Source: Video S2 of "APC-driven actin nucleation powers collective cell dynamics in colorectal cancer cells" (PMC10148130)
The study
The authors made human colorectal cancer cell lines stably expressing wild-type APC (APC-WT) or APC-m4, a version with two amino acid changes (L2539A I2541A) that cannot nucleate actin filaments but still binds actin monomers. They use them to ask what APC's actin nucleation does in cell junctions, cell size and movement within a sheet.

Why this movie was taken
It is the wound healing assay. HCT116 cells, which also have their own full-length APC, were grown to a confluent monolayer on collagen IV, kept without serum for 6-7 h, scratched with a pipette tip, then returned to medium with 10% serum. Left panel: APC-WT; right panel: APC-m4. The cell-free wound is on the right of each panel at the start. No fluorescent marker is described; the brownish tint is not explained. 10x air objective, one image every 30 min for 24 h; the clock's middle digits appear to count hours (last frame 00:24:00 hr). Scale bar 100 µm.

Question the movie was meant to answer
Does loss of APC's actin nucleation affect how cells of a wounded monolayer move, and if so how?

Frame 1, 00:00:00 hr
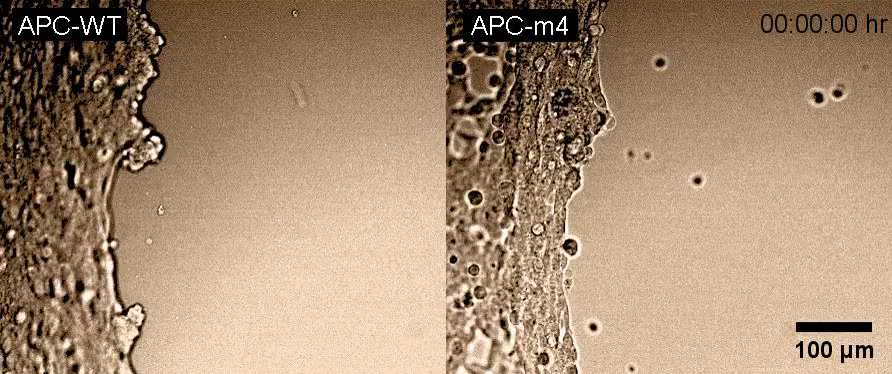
These HCT116 colorectal cancer cells form an epithelial sheet, held to one another by cadherin junctions tied to actin and to the collagen IV beneath by integrin adhesions. In epithelia generally, a scratch frees one side of the edge cells, which polarise, push out actin-driven lamellipodia and pull on followers through their junctions; direction and coordination depend on that coupling. APC can nucleate new actin filaments, and in other cells this helps focal adhesions turn over. APC-m4 lacks this activity, but these cells also keep their own APC, so any defect would mean that the mutant interferes with it, probably through APC's ability to dimerise.

Both sheets are freshly wounded and not yet visibly migrating: neither margin shows broad lamellipodia. The APC-WT sheet is continuous, with clumps of rounded, probably damaged or dislodged cells on its edge. The APC-m4 edge is a band roughly 90 µm wide, with features running parallel to the wound, perhaps compressed or folded by the tip. Behind it lie rounded cells and apparent gaps, and loose cells sit over the wound. Since the scratch could have caused these differences, they cannot yet be credited to APC. The sheets start unequal, so each advance must be judged from its own edge.

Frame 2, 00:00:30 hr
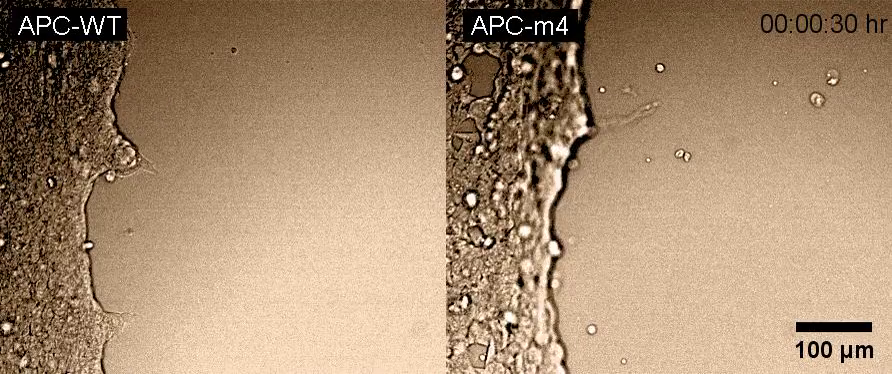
Both sheets are recoiling before they migrate. The APC-m4 margin has moved back about 20 µm while an open gap and some loose cells stayed nearly in place, so the band itself moved, not just the field. The APC-WT edge also lies some 20-35 µm further back, although without fixed landmarks a field shift may contribute. Cutting an epithelium generally releases junction- and myosin-borne tension, which is the probable cause here.

Thin strands left at the WT margin, roughly spanning its lost ground, are probably retraction fibres. The faint APC-m4 strand, about 85 µm long, exceeds the recoil and may be torn residue previously out of focus, so it is not clear evidence of protrusion.

With focus nearer the substrate, the APC-m4 band blurs while the sheet behind sharpens, supporting a raised, folded edge. That sheet is flatter than I described, though its gaps are real. Neither genotype shows net advance, so APC's role remains untested.

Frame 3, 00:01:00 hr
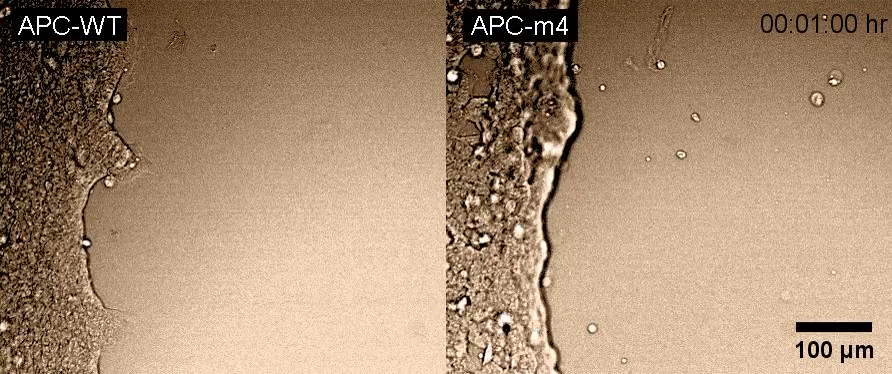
The APC-m4 edge is still retracting, but mainly within its raised border. The margin drops back another 10-16 µm while the nearest gap and several loose cells stay almost in place. The thick band narrows from its inner side too, revealing flatter cells, and its sharp point rounds off. This refines my earlier recoil account: a poorly attached flap is probably contracting or rolling up under its own actomyosin tension, while integrin-held cells behind it stay put.

The long APC-m4 strand has come free of the point: a similar strand now lies in the wound, turned parallel to the edge. That favours torn residue over protrusion, and its loss may have helped the point round off.

The APC-WT edge has nearly stopped retreating, moving only a few µm. Faint, thin fringes persist at its projections and could be early lamellipodia or leftover retraction fibres. The m4 sheet's continued retraction probably reflects its detached border, so it is not yet evidence about APC nucleation.

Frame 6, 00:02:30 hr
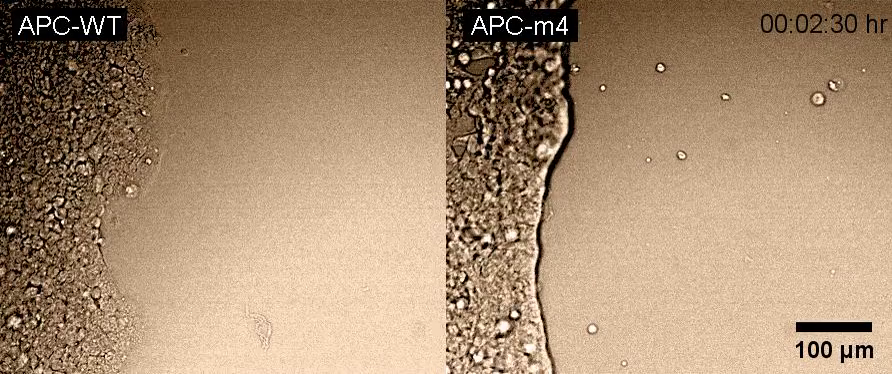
The APC-WT sheet has switched from recoil to migration. Its edge first spreads at the former projections, then gains about 25-45 µm on most of the front and somewhat less in the concavity. The margin turns from a sharp, thick contour into a thin, irregular one, as expected if edge cells are flattening and extending actin-driven lamellipodia, which makes the earlier fringes more likely early protrusions. Recognisable cells further back also shift forward by roughly 10 µm, so followers are probably being pulled along, although some field drift is possible.

The APC-m4 edge slips back another 5-13 µm, almost all of it by 1:30 h, then stands still, so its recoil ends before any broad advance begins. Its raised border flattens, revealing individual cells, but it keeps a smooth, thick outline, perhaps under contractile tension, with only one faint fringe midway along it by 2:30 h. Yet the larger gap behind it shrinks by more than half as neighbouring cells spread into it, so m4 cells can move into free space. The lag fits impaired migration, but the folded border could also explain it.

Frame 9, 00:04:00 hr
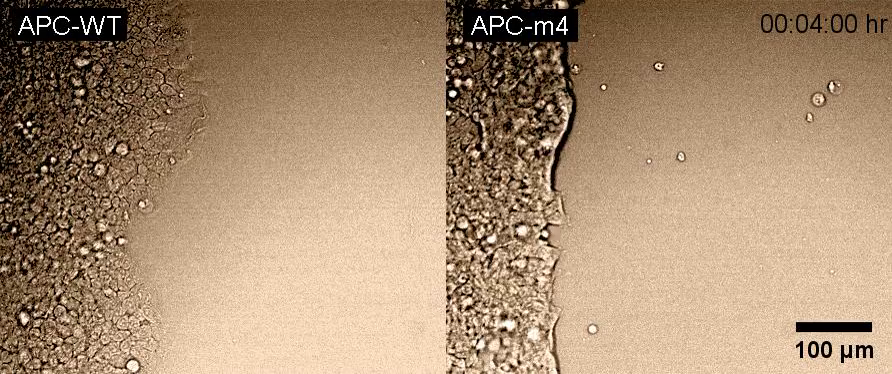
The APC-m4 sheet has begun to migrate, but only locally. Thin, flat cell fronts break through the smooth border one site at a time: first one midway along the edge, where a faint fringe was already present at 2:30 h, then others further down. They reach some 25-30 µm beyond the old margin and the thick contour disappears there, while a notch between two of them and the upper bulge hardly move. Cells there probably regained substrate contact and extended lamellipodia, with the remaining raised or tense border still holding back its neighbours. So m4 does not block protrusion, as expected if Arp2/3 drives it and endogenous APC remains. The gap behind the edge has nearly closed.

The APC-WT front advances along its whole length, about 45-60 µm at its upper part and 25-35 µm elsewhere. Broad, thin edge cells stay joined to followers whose outlines now look larger, suggesting that they spread too, although focus may contribute. The patchy m4 start could reflect weaker coordination or uneven release of the fold.

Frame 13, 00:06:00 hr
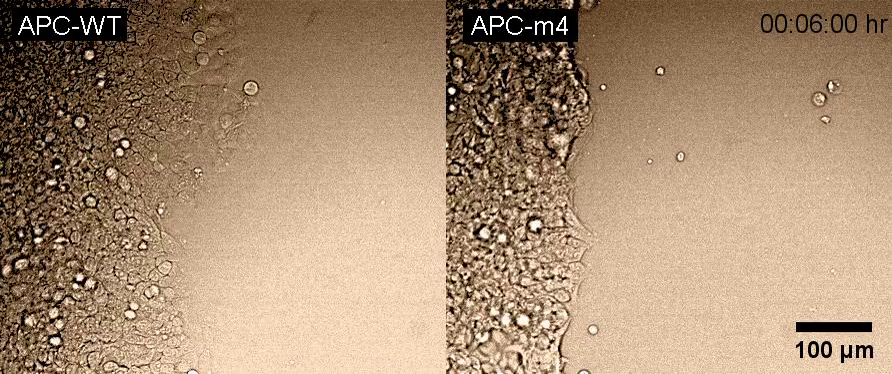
The APC-m4 edge is changing from a tense, raised border into a spreading front, mostly by extension from sites that were already moving. The two flat fronts midway along the edge fill the notch between them by 5:00 h, a local gain of about 35 µm that reaches nearly 60 µm by 6:00 h. The thick contour then disappears progressively from that side, while new thin fringes form beneath the upper bulge. Spreading cells probably help neighbours regain substrate contact, which favours uneven release of the fold as a cause of the patchy start. Smooth concave arcs between pointed cell fronts suggest that the edge still bears tension, perhaps through an actin cable.

Elsewhere, the m4 margin gains roughly 10-30 µm, against 50-60 µm at the upper APC-WT front and about 30-45 µm lower down. WT cells also fill their concavity with broad lamellae. Near the lower WT front, at least three rounded cells each become a pair within 30 min between 4:30 and 6:00 h, so cells divide while the sheet advances. As the fold disappears, m4's slower advance becomes more informative about APC, though the late start still confounds it.

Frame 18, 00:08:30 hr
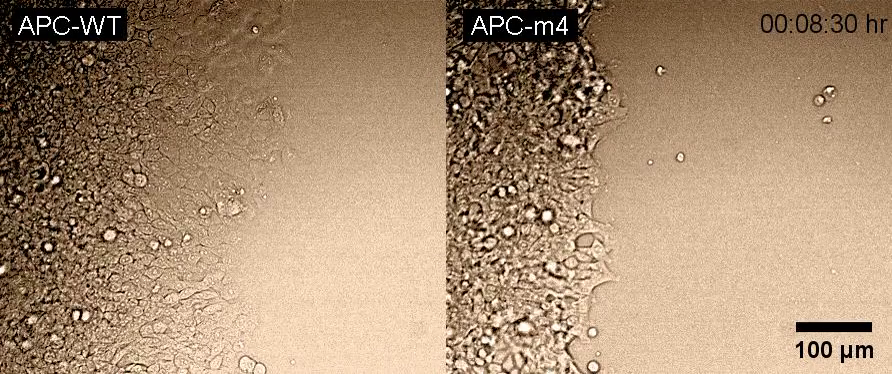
The APC-m4 sheet now migrates from most of its edge, but its advance is still led by separate points. A flat front erupts from the upper bulge by 7:00 h and gains about 45 µm, reaching past a loose cell that hardly moves; elsewhere the gain is roughly 15-35 µm. Smooth arcs between the points suggest that edge tension still restrains the cells there. Cells just behind the front elongate toward the wound, so they can polarise. By 8:00 h a small gap appears behind the lower front, where junctions may have parted or protrusions enclosed bare substrate.

The APC-WT sheet gains roughly 60-90 µm and largely fills its concavity, with spread followers keeping contact. The large round cell at its front becomes two smaller cells by 6:30 h, so it was probably mitotic; division accompanies, but need not drive, the advance.

With the fold mostly gone, m4's persistent lag fits APC-m4 interference better, although its denser-looking sheet and late start remain confounds.

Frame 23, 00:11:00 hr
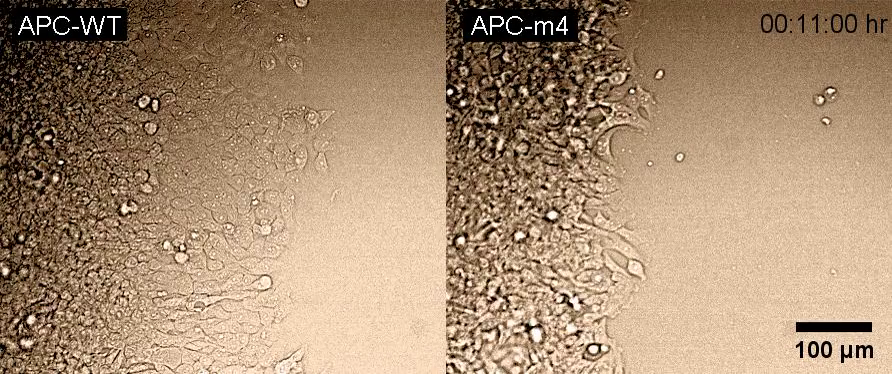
The APC-m4 front is becoming more protrusive, but its cells pull forward as strands rather than as one sheet. The small gap behind the lower front widens from about 30 to 45 µm by 9:30 h, then opens into the wound as the cells bridging it stretch into long spindles. One of these keeps a thick body at its tip and a trailing tail toward the sheet. That favours junctions parting under traction over simple enclosure of bare substrate. Angular, branching cells also lead the upper edge, beside arcs that have hardly moved. The m4 points gain about 40-50 µm and much of the remaining edge roughly 25-35 µm.

The APC-WT front gains about 50-65 µm, and large, flat cells now extend deep behind it. Its uppermost leaders, however, also become triangular and seem to loosen from neighbours, so loosening is not unique to m4. The speed difference is narrowing, so m4's late start explains part of its total lag; uneven coordination remains the stronger, still tentative, link to APC nucleation.

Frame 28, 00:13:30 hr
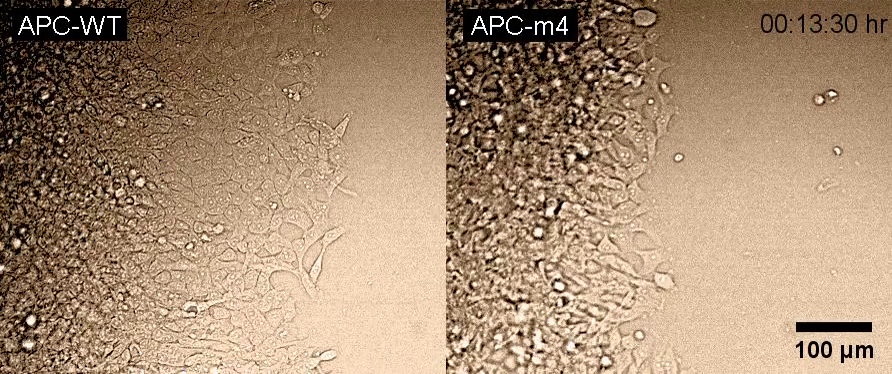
The APC-m4 sheet is evening out its front as the lagging stretches catch up. Cells in the former arcs midway along the edge and beneath the upper points gain roughly 40-50 µm, against about 25-40 µm at the points themselves. Any cable tension there has therefore eased or been overcome by protrusion. The leading cells stay attached: their neighbours spread alongside and extensions reconnect ahead of the open pockets, leaving small holes. Elongation toward the wound now reaches several cell rows back, so followers can polarise too.

The APC-WT front gains roughly 25-60 µm, but its leaders become branched or spindle-shaped. From about 13:00 h gaps open behind the lower ones, probably as traction strains junctions faster than followers fill in.

Strand-like migration now appears in both sheets and their speeds overlap, which weakens my earlier link between uneven coordination and APC nucleation. The clearest remaining difference is WT's deeper zone of large, flat cells behind the front; m4 looks more crowded, though its initial fold may contribute.

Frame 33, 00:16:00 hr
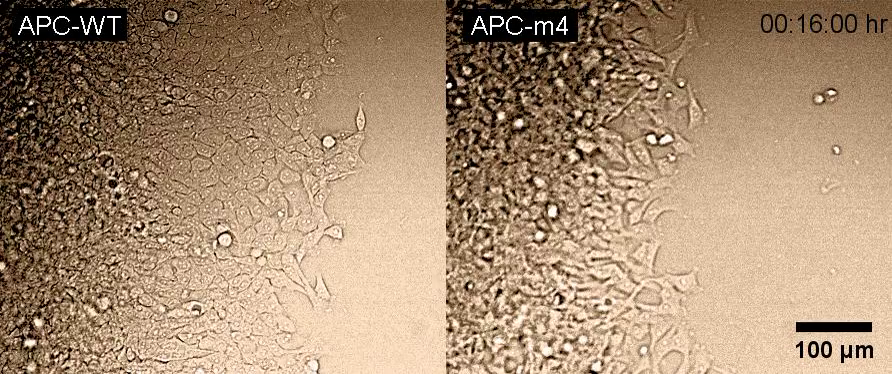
The two sheets have traded pace, mainly because APC-WT slows. Its lower leaders gain almost nothing as the bridge around their pocket parts; followers fill much of the space and two spindle-shaped leaders remain. The midfront gains about 20-30 µm, and one leader turns its long axis along the wound, so it is no longer pulling straight ahead. Protrusion without followers probably gains little ground.

APC-m4 points gain about 30-40 µm, with roughly 20-30 µm between them, while pockets persist behind the upper leaders. Its cells also proliferate: a round cell near the lower front becomes a pair by 15:00 h and flattens by 15:30 h, and another divides by 16:00 h. Several rounded WT cells may be entering mitosis.

APC-m4 therefore does not visibly block division or sustained protrusion. Delayed onset alone does not explain the earlier speed gap, however: since it began to move, the m4 front has averaged only about 10-15 µm/h and never matched the 20-25 µm/h that WT held for most of its advance. WT's deeper zone of spread cells persists.

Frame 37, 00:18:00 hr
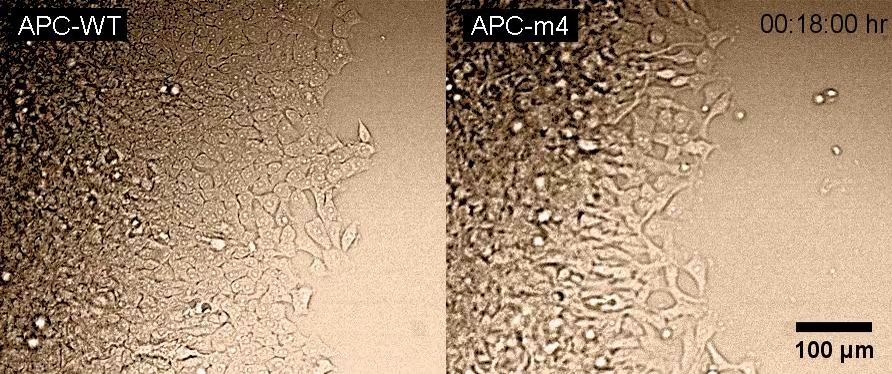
The APC-m4 sheet keeps advancing while consolidating ground behind its upper leaders. The divided pair beside the pocket flattens by about 17:30 h, and it and neighbouring followers spread across most of the open substrate, leaving flat cells with visible nuclei by 18:00 h. Followers can therefore catch up, probably by lamellipodial spreading into free space. Upper and middle points gain roughly 35-45 µm, but the bay below them gains only about 10-30 µm and is crossed by a drawn-out cell, probably under traction, while a lower pocket persists.

The APC-WT front gains only about 10-25 µm at most points, and its leaders do not hold their extensions. The lower one extends, then withdraws some 35-40 µm after 17:00 h into a compact cell, while followers fill in behind it; the midfront spindle rounds up at 17:00 h and elongates again by 17:30 h without gaining ground. Both probably lost adhesion at their front or were pulled back by neighbours.

Spread m4 cells now weaken my claim that a deep zone of flat cells distinguishes WT, though m4's crowded, elongated rows still begin closer to its edge. Neither steady advance nor gap filling is visibly blocked by APC-m4.

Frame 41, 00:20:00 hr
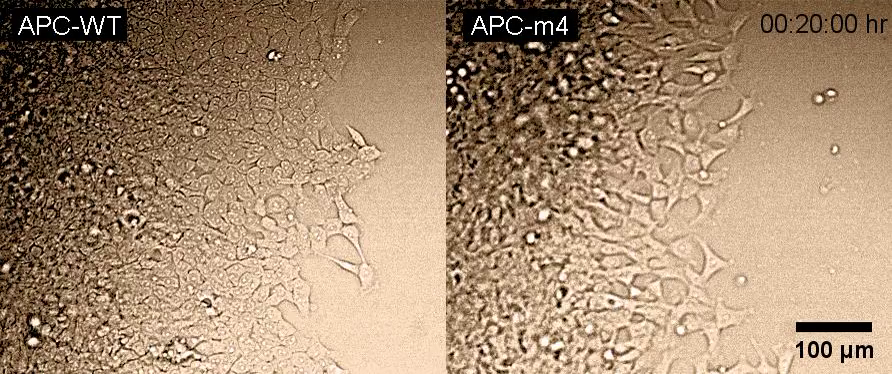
The APC-m4 front is still gaining ground, but as an open network more than a closed sheet. Its lagging bay is now largely occupied, advancing roughly 30-50 µm, and the leading points gain about 20-50 µm. New pockets nevertheless separate many leaders from followers, which stay joined by narrow bridges, so cells probably advance faster than junctions can close the space. One upper cell stretches into a long arc along the wound by 19:30 h, then becomes a compact, forward-pointing leader at 20:00 h, probably after releasing a side contact. A rounded cell behind the front becomes a pair by 19:00 h, another sign that m4 cells divide.

Most of the APC-WT front barely moves. After 19:30 h its lower leader hauls its body some 25 µm into the wound behind a thin lamella it had already extended, drawing two neighbours out into tapering tethers, so the leading edge itself gains little.

I called m4 gap filling unimpaired, but pockets now open as readily as they close. They extend along much of the m4 front but are local in WT, consistent with weaker m4 cohesion, although its faster advance could also produce them.

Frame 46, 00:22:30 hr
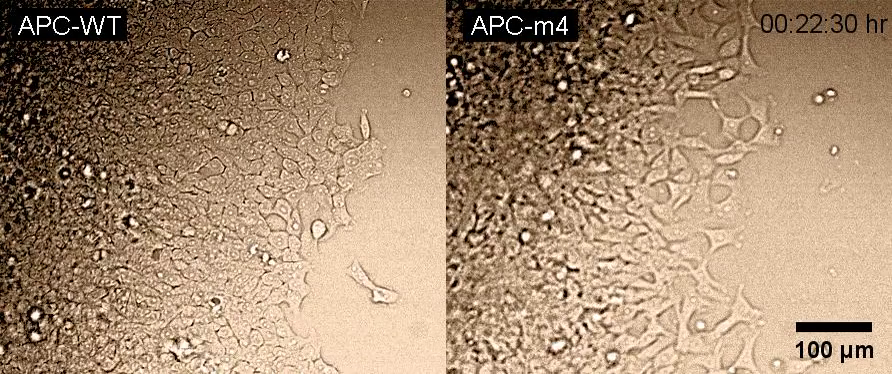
Leaders now break free of both sheets. In APC-WT, one of the lower leader's two tethers is gone by 20:30 h, and by 21:00 h the leader, perhaps two cells, sits alone some 50 µm ahead. Traction probably outpulled its last contacts. Once free it creeps only about 20 µm into the wound while changing shape, and the former neighbours close their pocket into a compact edge. The upper WT leaders hardly advance. A rounded WT cell inside the sheet becomes a pair by 22:00 h, so the slow front still proliferates.

At the lower end of the APC-m4 front, a thin bridge still links a few leading cells to the sheet at 21:00 h; by 21:30 h it is gone and they lie about 35 µm ahead, though links outside the field cannot be excluded. m4 points gain roughly 20-50 µm, most at the upper leaders, where a ring of narrow, connected cells surrounds a pocket about 50 µm wide by 22:00 h. Lower down, one leader extends a long process by 21:00 h that has shortened an hour later, so protrusions there are not always anchored.

Detachment in WT too weakens my suggestion of poorer m4 cohesion; more pockets remain the clearer m4 difference.

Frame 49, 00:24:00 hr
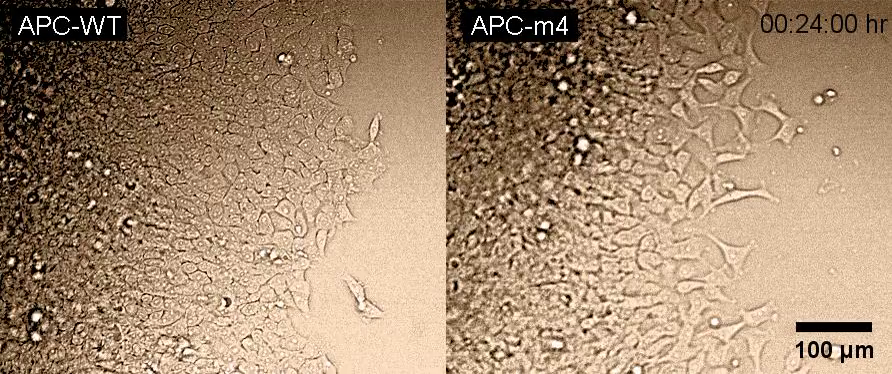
A second APC-m4 leader group now seems to be parting from its sheet. The ring around the upper pocket is still joined by thin bridges at 23:30 h, but by 24:00 h it has opened. The foremost cells lie some 15 µm ahead of their former partner, with only a pointed tail toward it, so traction is probably outpulling the junction. Midway along the edge, the rims of two pockets give way after 23:00 h and a leader stretches into a spindle almost 90 µm long, gaining about 50 µm; lower points gain roughly 15-25 µm.

The APC-WT front gains little and stays compact; an edge cell rounded at 22:30 h is a pair by 23:00 h. Its detached cells slide about 20 µm along the wound and slip slightly back, as if without directional guidance from neighbours.

Over 24 h, APC-m4 cells start late, then advance persistently at about 13 µm/h as an open, elongated network, while WT runs at about 22 µm/h until 13:00 h and then almost stops. This fits impaired early coordination and perhaps cohesion rather than blocked motility. The initial fold and single field per line keep APC's role tentative; cell tracking in replicates would test it.

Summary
These HCT116 sheets close a wound when edge cells push out lamellipodia and pull followers through cell-cell junctions. Neither wound closes by 24 h.

Both edges first recoil, probably releasing tension. By 2:30 h the APC-WT edge flattens and advances, gaining about 200-250 µm by 11:00 h with a deep zone of spread, connected cells behind it. Its leaders loosen from about 11:00 h and its front, which had run at about 22 µm/h, slows after 13:30 h to about 2 µm/h; one small group detaches by 21:00 h while followers fill gaps behind the compact front.

The APC-m4 edge starts as a thick, probably folded border that slips back until about 1:30 h, then stands still. Flat fronts break out locally by 4:00 h, and the sheet gains only about 100 µm on average by 11:00 h (50-140 µm along the edge). It keeps a nearly steady 13 µm/h through elongated leaders joined by narrow bridges around open pockets; a few cells part from its lower end by 21:30 h. By 24:00 h, its leaders' net advance approaches WT's, although its bays lag. Cells divide in both sheets, visibly near the WT front from about 5:00 h.

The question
The movie answers partly. Under APC-m4, migration starts later, is slower early and is less even. The 2:30 and 11:00 h frames show the lag; those at 18:00 and 24:00 h show pointed leaders, pockets and bays, against a more continuous WT front. This fits weaker coordination when APC nucleation is impaired, with protrusion and motility preserved. In related cell lines APC-m4 acts dominantly over endogenous APC (PMC11053316), so an effect here is plausible.

Late onset does not explain all of the lag: once moving, m4 runs at about half WT's earlier speed. Yet m4 outpaces WT late, because WT slows. Leaders loosen and detach in both sheets, so cohesion differs in degree at most. The folded m4 edge (0:00 h), single field per line and lack of cell tracks prevent firm attribution or a verdict on directional persistence.

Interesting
1. The sheets trade pace after about 13:30 h, because WT slows while m4 stays steady. WT leaders may lose productive coupling to followers. That m4 is simply at an earlier stage is less likely, since it never reaches WT's early speed. The crossover is clear here; its cause is uncertain. Barrier-made wounds, replicate fields and speeds aligned to migration onset would test it.

2. The m4 front becomes a network of narrow bridges around pockets. Junctions may yield under traction before followers spread. I am confident of the architecture, but only moderately of weaker junctions, because WT opens pockets too. Live E-cadherin and F-actin imaging, traction-force microscopy and junction laser cuts could separate weak adhesion from strong pulling.

3. The m4 border gives way point by point, leaving smooth arcs between flat fronts (4:00-8:30 h). A contractile actin cable may restrain edge cells until neighbours regain substrate contact; uneven unfolding is an alternative. My confidence in a cable is low. Imaging phospho-myosin and F-actin, cutting arcs or mild ROCK inhibition would test it.

